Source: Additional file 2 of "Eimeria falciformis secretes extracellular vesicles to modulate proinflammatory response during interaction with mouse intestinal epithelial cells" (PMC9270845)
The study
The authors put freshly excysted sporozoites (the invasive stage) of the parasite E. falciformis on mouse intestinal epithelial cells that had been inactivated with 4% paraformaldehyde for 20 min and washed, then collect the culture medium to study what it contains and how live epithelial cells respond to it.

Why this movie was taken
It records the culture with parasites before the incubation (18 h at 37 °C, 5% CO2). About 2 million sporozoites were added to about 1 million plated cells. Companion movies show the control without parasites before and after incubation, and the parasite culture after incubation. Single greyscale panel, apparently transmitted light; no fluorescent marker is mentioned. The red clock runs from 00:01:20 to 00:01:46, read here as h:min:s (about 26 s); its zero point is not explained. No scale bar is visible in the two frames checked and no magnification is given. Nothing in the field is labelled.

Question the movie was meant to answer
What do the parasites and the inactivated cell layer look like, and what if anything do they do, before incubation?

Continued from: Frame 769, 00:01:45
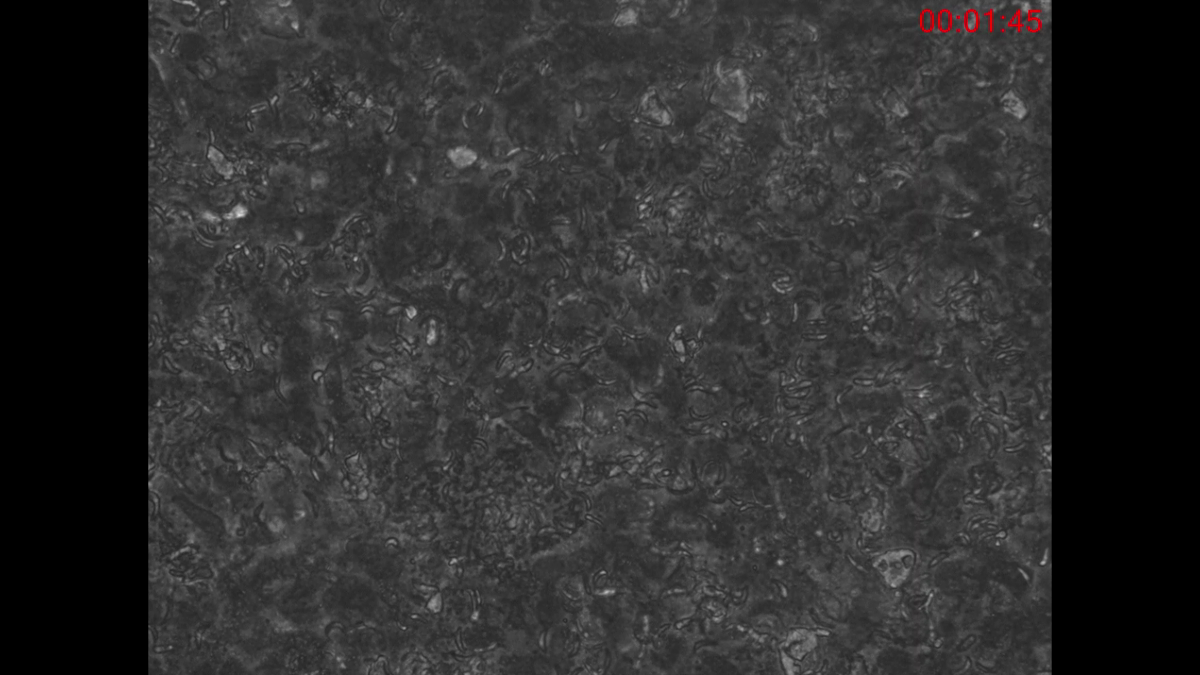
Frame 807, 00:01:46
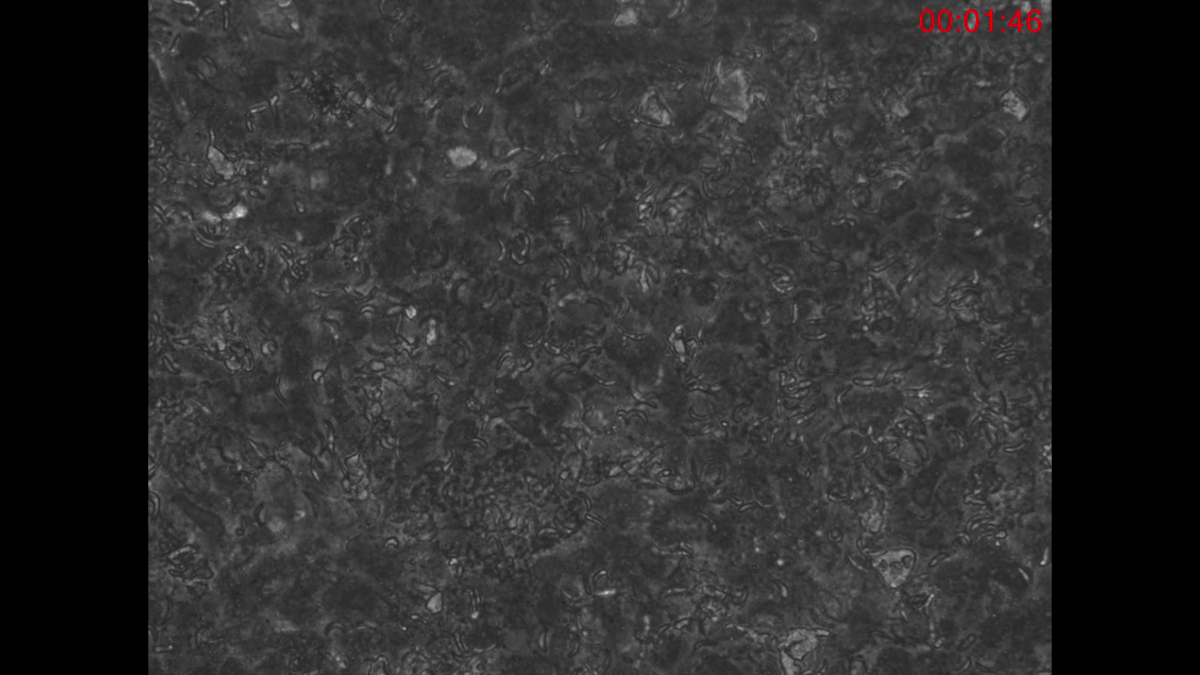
The sporozoites stay almost at rest through this last second or so: the ring-like parasite, the stacked crescents below it, the chain bordering the darker epithelial cell and the fan-like group all keep their positions and curvature. Slight differences in outline do not amount to flexing, and I see no glide or entry.

The fixed layer is equally still. Living epithelium would also barely change in 26 s, so its unresponsiveness rests on the paraformaldehyde treatment, not on this movie.

The clip therefore works mainly as a baseline: many crescent-shaped, outwardly intact parasites in and around a nearly continuous sheet, most of them stationary and a few moving locally, which suggests that at least those few are alive. Intact outlines suggest that most have not lysed, but do not prove viability. Comparing this state with the culture after 18 h could reveal loss of shape or numbers, while protein or viability assays would be needed to separate active secretion from leakage.

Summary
The culture pairs *E. falciformis* sporozoites, polarised cells that in related parasites glide by coupling secreted adhesins to an actin–myosin motor, with epithelium that paraformaldehyde should have made unable to respond. Throughout 00:01:20–00:01:46, crescent-shaped, outwardly intact parasites lie singly or in tangles over a nearly continuous sheet. Most stay in place, and the gap edges do not move.

A minority do move. One crescent swings out of the right-hand tangle about a nearly fixed point and bends into a hook (about 00:01:22–00:01:24). A compact bright body tips into a streak about one parasite long (about 00:01:34–00:01:36). Stacked crescents turn toward or away from level in steps (to 00:01:29 and again to 00:01:42), and a blurred body at the left margin creeps about two thirds of a parasite length over the clip. These changes last and differ in direction, so drift and focus alone do not explain them. In the companion parasite-free culture the layer shows no such changes over 20 s. I saw no productive glide or entry. The movie cannot show secretion or separate resting, attached and dead parasites among the still ones.

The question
The movie answers this largely for appearance and partly for behaviour. Every frame shows many slender, curved sporozoites among and over a mottled, nearly continuous epithelial layer with a few pale gaps, and 00:01:20 and 00:01:46 show this at both ends. The parasites are mostly stationary, with local activity in a few. The best evidence is the swinging crescent (00:01:22–00:01:24), then the tipping body (00:01:34 versus 00:01:36). Both suggest live, partly attached cells, although the movie does not identify the motor. The chain of crescents bordering the darker cell, which holds position throughout, argues against widespread, rapid gliding. The movie does not answer whether parasites enter cells or secrete proteins.

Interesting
First, one sporozoite swings about one end and another probable one tips from end-on to flat. Waving, in which a cell attached at one end moves its body around, is described in *Plasmodium* sporozoites (PMC8557484). Confidence in the movements is high, in the motor as their cause moderate for the swing and low for the tipping, which could be passive. Faster imaging through several focal planes, with and without cytochalasin D, would test it.

Second, an isolated oval gap has a smooth edge at 00:01:20 but a more angular lower one by 00:01:42. A parasite may be edging along it, or the fixed cell border may be loosening; focus could also contribute. Confidence in the cause is low. Membrane-stained epithelium and labelled parasites, beside the parasite-free control, would separate these.

Third, several crescents lie in parallel stacks whose members turn slowly. They could be holding one another, trapped along cell borders, or still grouped after excystation. The stacking is clear, its cause unknown. Comparing stacking on bare plastic and fixed cells, at low density and after gentle dispersal, would help.

